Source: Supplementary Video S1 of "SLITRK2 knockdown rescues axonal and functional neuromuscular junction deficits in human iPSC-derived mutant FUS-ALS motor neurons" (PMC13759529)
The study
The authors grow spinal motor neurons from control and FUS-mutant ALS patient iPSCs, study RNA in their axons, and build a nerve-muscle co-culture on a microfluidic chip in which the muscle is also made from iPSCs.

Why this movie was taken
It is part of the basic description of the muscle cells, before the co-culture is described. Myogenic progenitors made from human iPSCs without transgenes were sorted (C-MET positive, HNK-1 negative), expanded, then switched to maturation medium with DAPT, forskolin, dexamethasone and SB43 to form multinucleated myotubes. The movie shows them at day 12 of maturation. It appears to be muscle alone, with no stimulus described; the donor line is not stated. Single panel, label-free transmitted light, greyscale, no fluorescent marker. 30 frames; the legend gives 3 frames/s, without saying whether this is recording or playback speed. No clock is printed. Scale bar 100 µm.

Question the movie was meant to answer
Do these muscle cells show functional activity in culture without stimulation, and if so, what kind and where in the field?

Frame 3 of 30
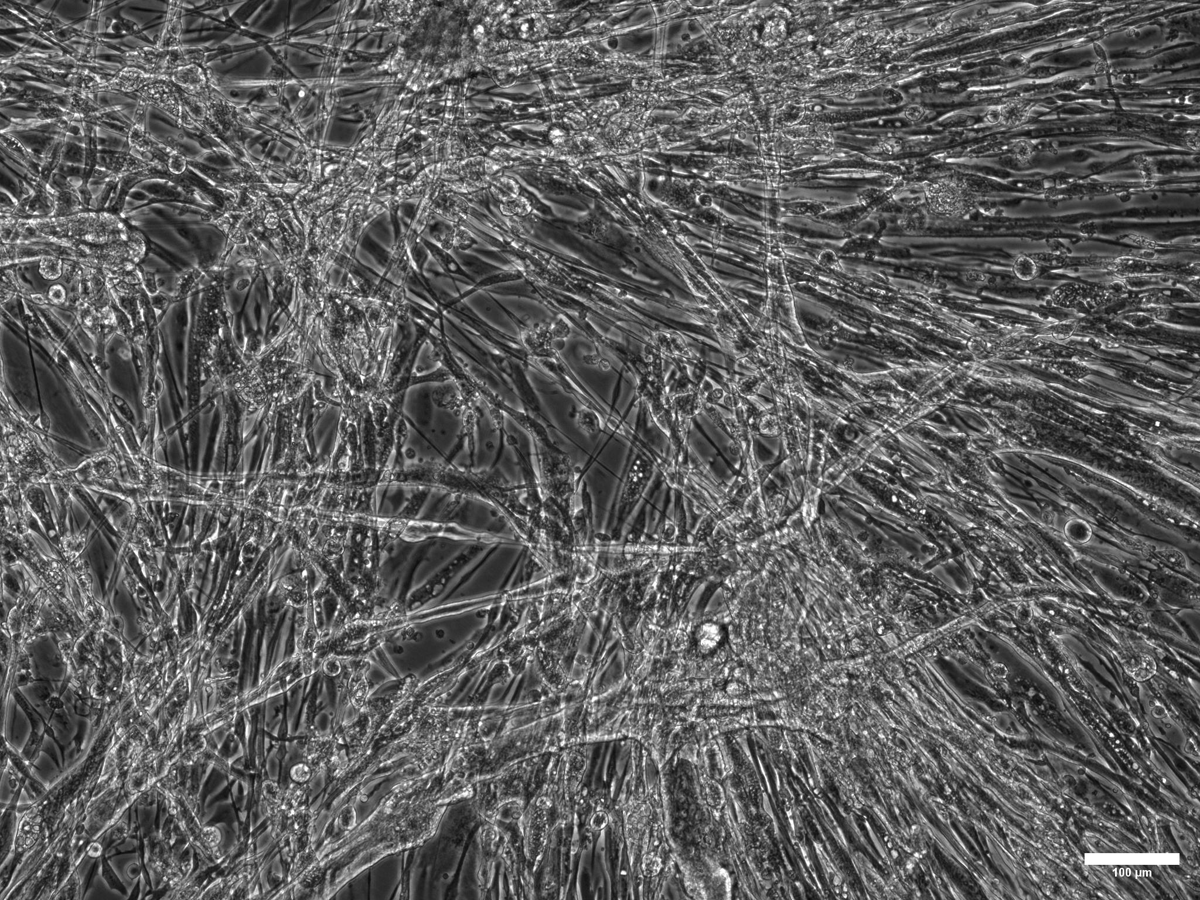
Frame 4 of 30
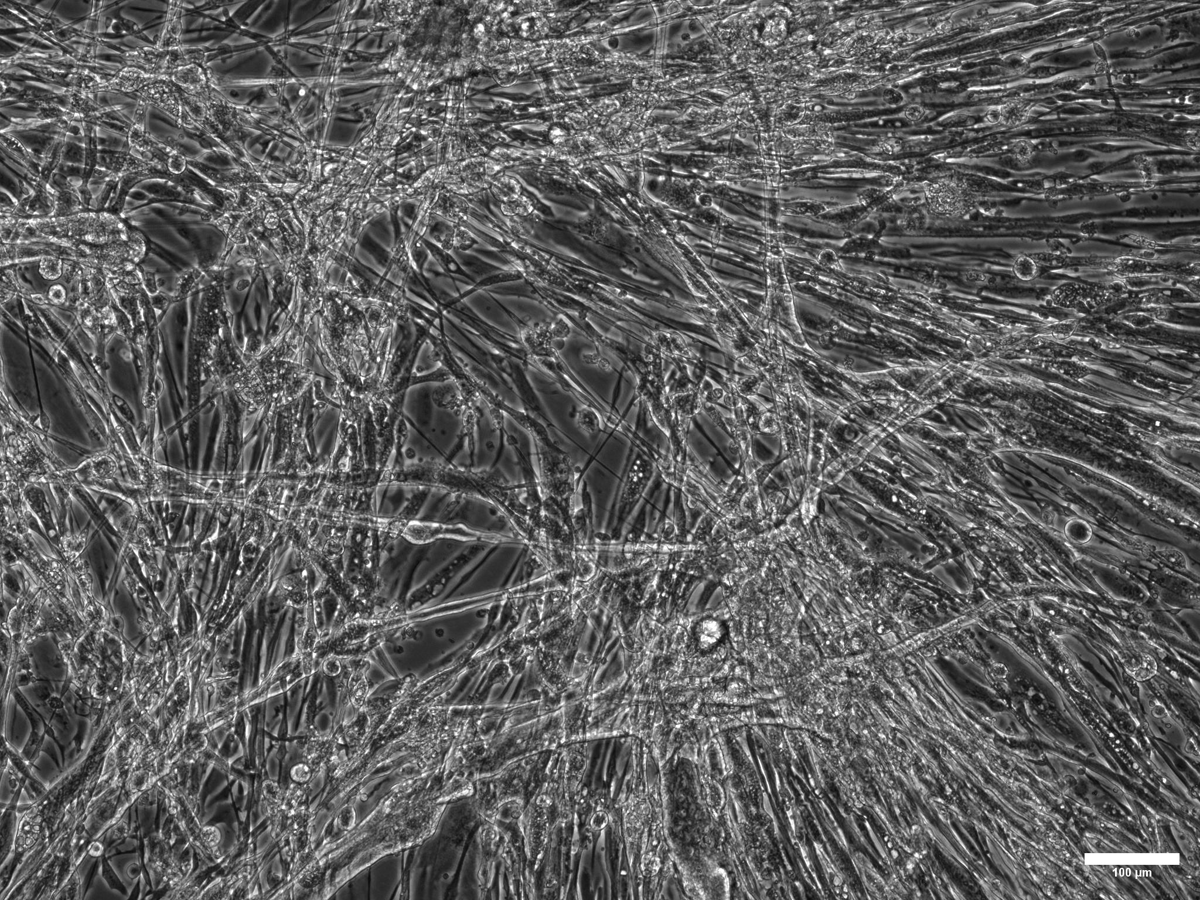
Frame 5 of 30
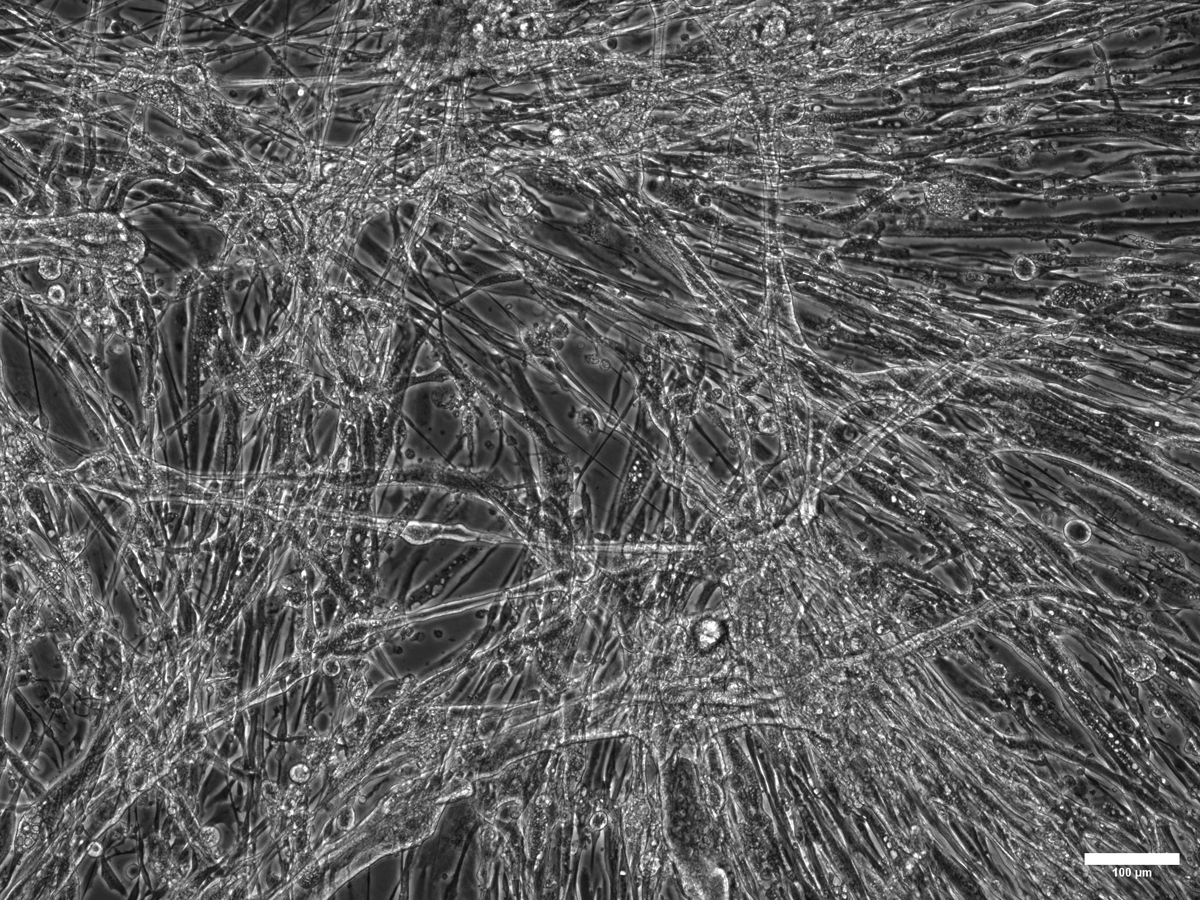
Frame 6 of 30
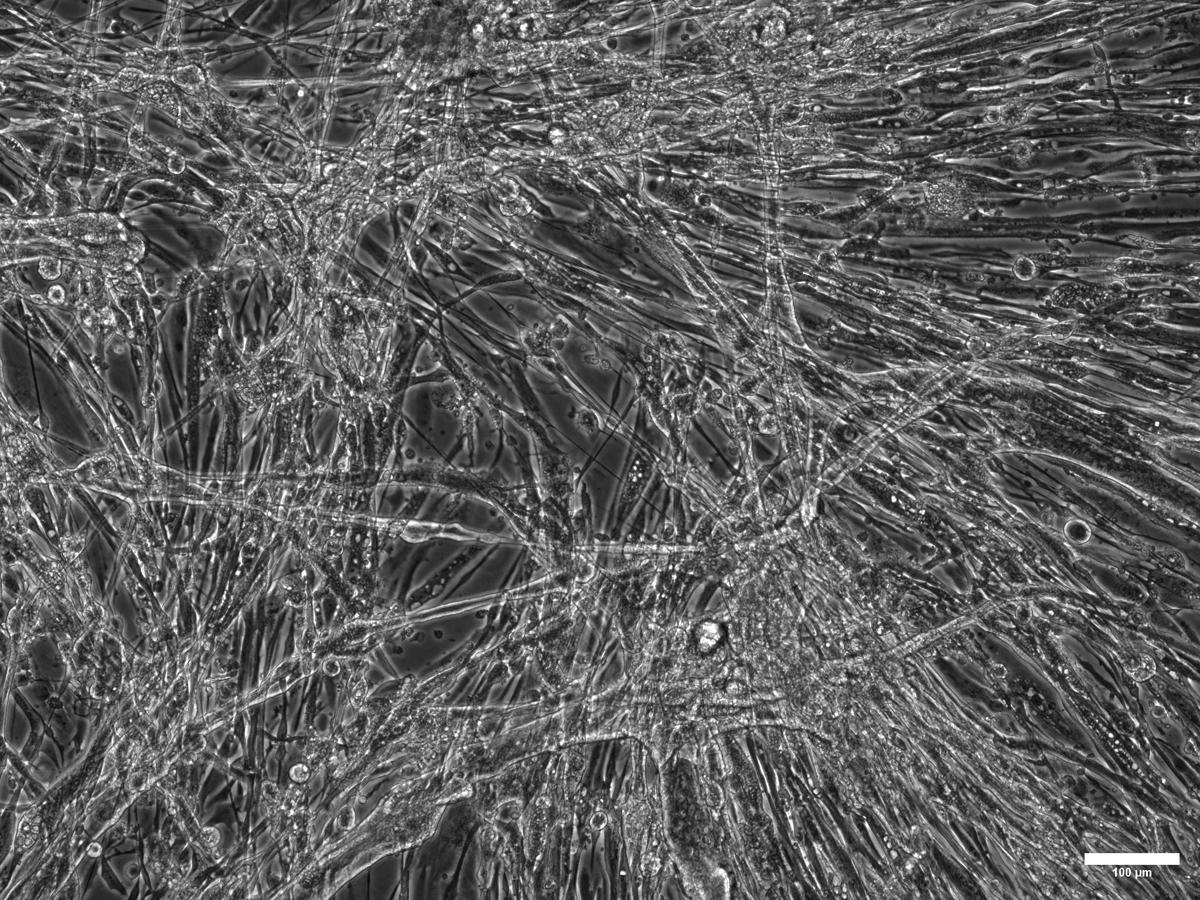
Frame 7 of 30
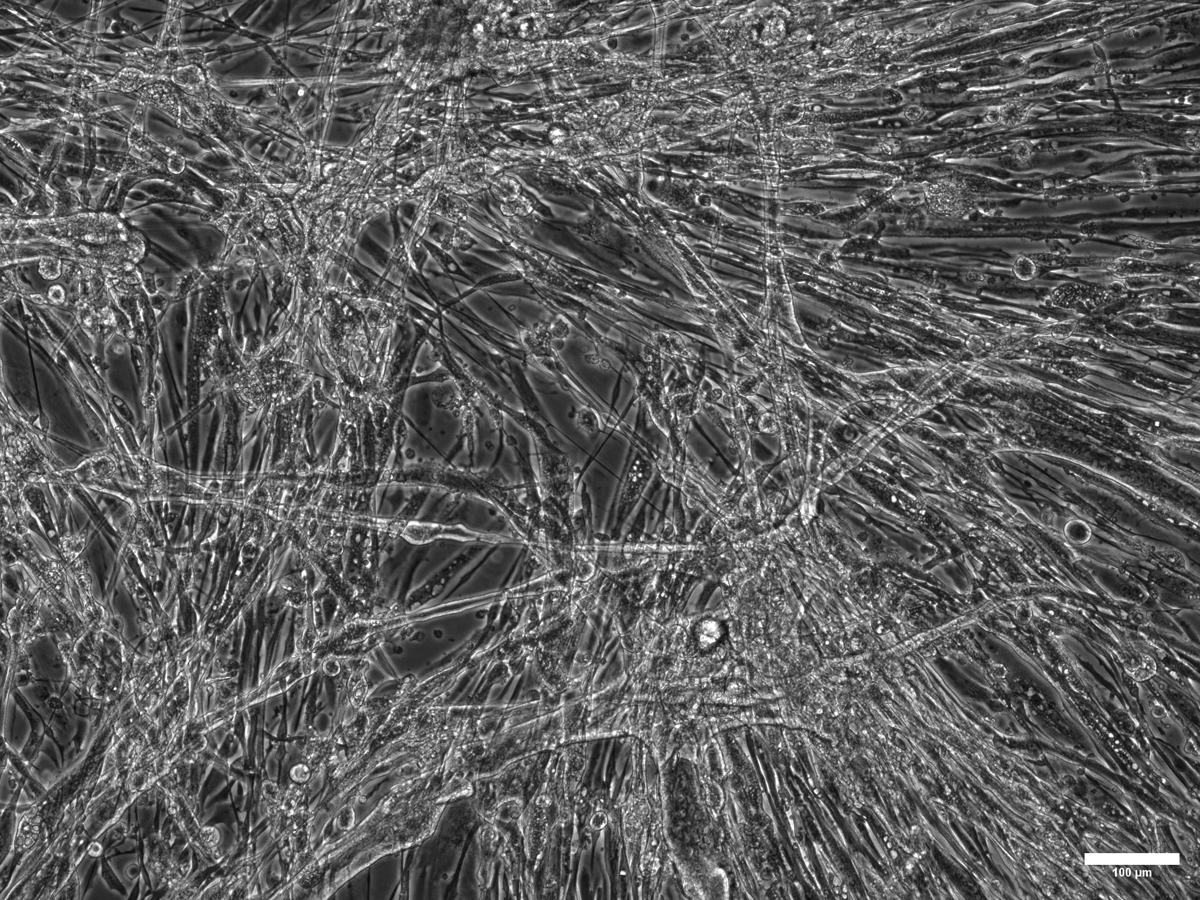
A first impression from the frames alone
The frame-24 contraction cannot be the same event as the weak pulls, so output really varies. Frames: the body is displaced nearly 5 µm at frame 24 and still about 3.5-4 µm at frame 25. It moves only about 2 µm at frames 6 and 8, about 0.5 µm at frames 11 and 14, and about 3 µm at frame 21. Inference: the frame-24 event stayed strong for at least about one sampling interval. If every twitch had that size and duration, at least one frame per twitch should show a displacement of about 3.5 µm or more, whatever the sampling phase. The weak pulls do not, so chance sampling alone cannot explain the range. Either force or duration changed, or frames 24-25 hold two events close together. This sharpens the earlier notes, which left sampling as a full alternative. Graded calcium release, variable recruitment or summation are possible causes; none is visible.

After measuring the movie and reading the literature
One longer or doubled twitch; force change unproven
One of eight contractions in this muscle culture either lasted longer than at least five of the others or was two twitches close together, but the movie is too slow to prove that contraction strength changes, and its frames appear to be stored in the wrong block order.

The test that would settle this, fast filming or calcium imaging, cannot be run here: there is one movie, one junction and eight events, and the true frame interval is not stated.

The myotube sheet pulls on a central junction, and the bright body riding on it reports each pull. It moves 4.7 µm at frame 24 and 3.5 µm at frame 25, but 3.1 µm at frame 21, 2.2 and 1.7 µm at frames 6 and 8, and 0.7 and 0.4 µm at frames 11 and 14. The first reader's measurements hold. The motion is local: a second focus moves in frame 29 while the centre is still. At the body, weak frames look like true small shifts rather than averaged frames (6 of 6 comparisons); in the sheet below, the test is undecided in 5 of 6.

The reader's argument needs even spacing. Slow drift supplies a clock, and shows something unsuspected: the file is out of order. Drift jumps back at 4|5, 14|15 and 26|27, and the order 27-30, 15-26, 5-14, 1-4 makes all 29 steps nearly equal, with resting-image similarity agreeing (rho 0.98 against 0.46). Acquisition, editing or decoding could be the cause, and the whole order may be reversed. Frames 21-26 lie inside one block, and the 24-25 step is 1.00 ± 0.03 intervals, assuming steady drift. A story built on file order across those seams would be wrong.

With even spacing, an identical rise-and-fall twitch should show at least 0.77 of the frame-24 size once per event. Five of seven other events clearly do not; frame 21 misses only marginally and frame 3 reaches it. Fitting one identical pulse fails, mostly on 24-25. So that event was longer than those five, or was two twitches.

Does peak force vary? Fixed-height twitches plus one doublet fit the numbers, but free timing makes that easy, and random phase seldom yields so many weak events (p = 0.014 for that pulse; 4 of 480 shapes above 0.05). This leans toward real variation. Against certainty, events recur about every three frames, so phases may not be random. The shared pattern (cosine 0.96-0.99 for strong and middle events) speaks against different sources. Calcium, recruitment and summation are untested.

The paper reports only spontaneous contractions; no figures could be viewed. Fusion of twitches in human muscle cultures is known under stimulation. What remains is one ordinary long or paired event, and a caution: this movie cannot grade contraction strength, and its frame order should be checked against the original file.

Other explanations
1. All twitches identical and single, chance phase alone: about 0.07; against it, 5 of 7 events below the bound and SSE 0.28. 2. Peak force or size truly varies between events: about 0.45, can coexist with the best explanation. For: free heights with one duration fit best (SSE 0.007) and the random-phase test disfavours most identical pulses. Against: one free height per event makes that fit nearly saturated; 4 of 480 identical pulse shapes are still tolerated; phases may be locked. 3. Different regions active in different events: about 0.1; pattern cosine 0.96-0.99 in strong and middle events. The weakest events are lower (0.82-0.89), which noise would also give. Parallel fibres within the junction are not resolvable. 4. Artefact (drift, averaging, uneven frames): about 0.05. Drift removed; averaging argued against at the body but not decided in the sheet; 24-25 spacing normal. The block splice is real but outside f21-26. 5. Aliasing, with f24 and f25 two of many unseen twitches: not excluded because 3 frames/s may be playback speed; a form of the doublet reading.

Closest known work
Nearest: PMC4337710 (passages read): human myobundles twitch spontaneously (Video 1), and twitches fuse into stronger tetanic contractions when stimulation frequency rises. Same: human muscle, spontaneous twitches, summation as a mechanism; differs: primary cells in 3D, fusion shown under stimulation. PMC5760720 (passages read): hPSC myotubes contract spontaneously in 2D, with spontaneous calcium transients and 1 Hz twitch and 20 Hz tetanic responses. PMC10427763 (passages read): PIV of optogenetically driven myotubes, per-twitch amplitude and times, tetanus-twitching in some trained cells but not controls. PMC5095645 (passages read): spontaneous bursts of field potentials with non-constant amplitudes in contracting rat myotubes. PMC7712960 (passages read): iPSC myotubes contract spontaneously; 50 frames/s video. PMC9189389 (passages read): transgene-free hiPSC myotubes with self-contraction. What is left as new: one unstimulated long or paired event in one transgene-free iPSC myotube culture, and the frame-order fault in this file.

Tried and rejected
Mask-wide Lucas-Kanade drift gave jumping, unusable values and was discarded with its similarity numbers; patch correlation replaced it. Checks returned nothing; a check stopped on an error after printing the scale bar. Blend against rest-shift was ambiguous for f3, f21 and f25, so it was repeated with nearer source frames: clear at the body, undecided in the sheet. Twitch asymmetry as a test of time direction: too few two-frame events. Doublet with random phase: mostly disfavoured, so my first wording that fixed-height twitches explain everything was withdrawn.

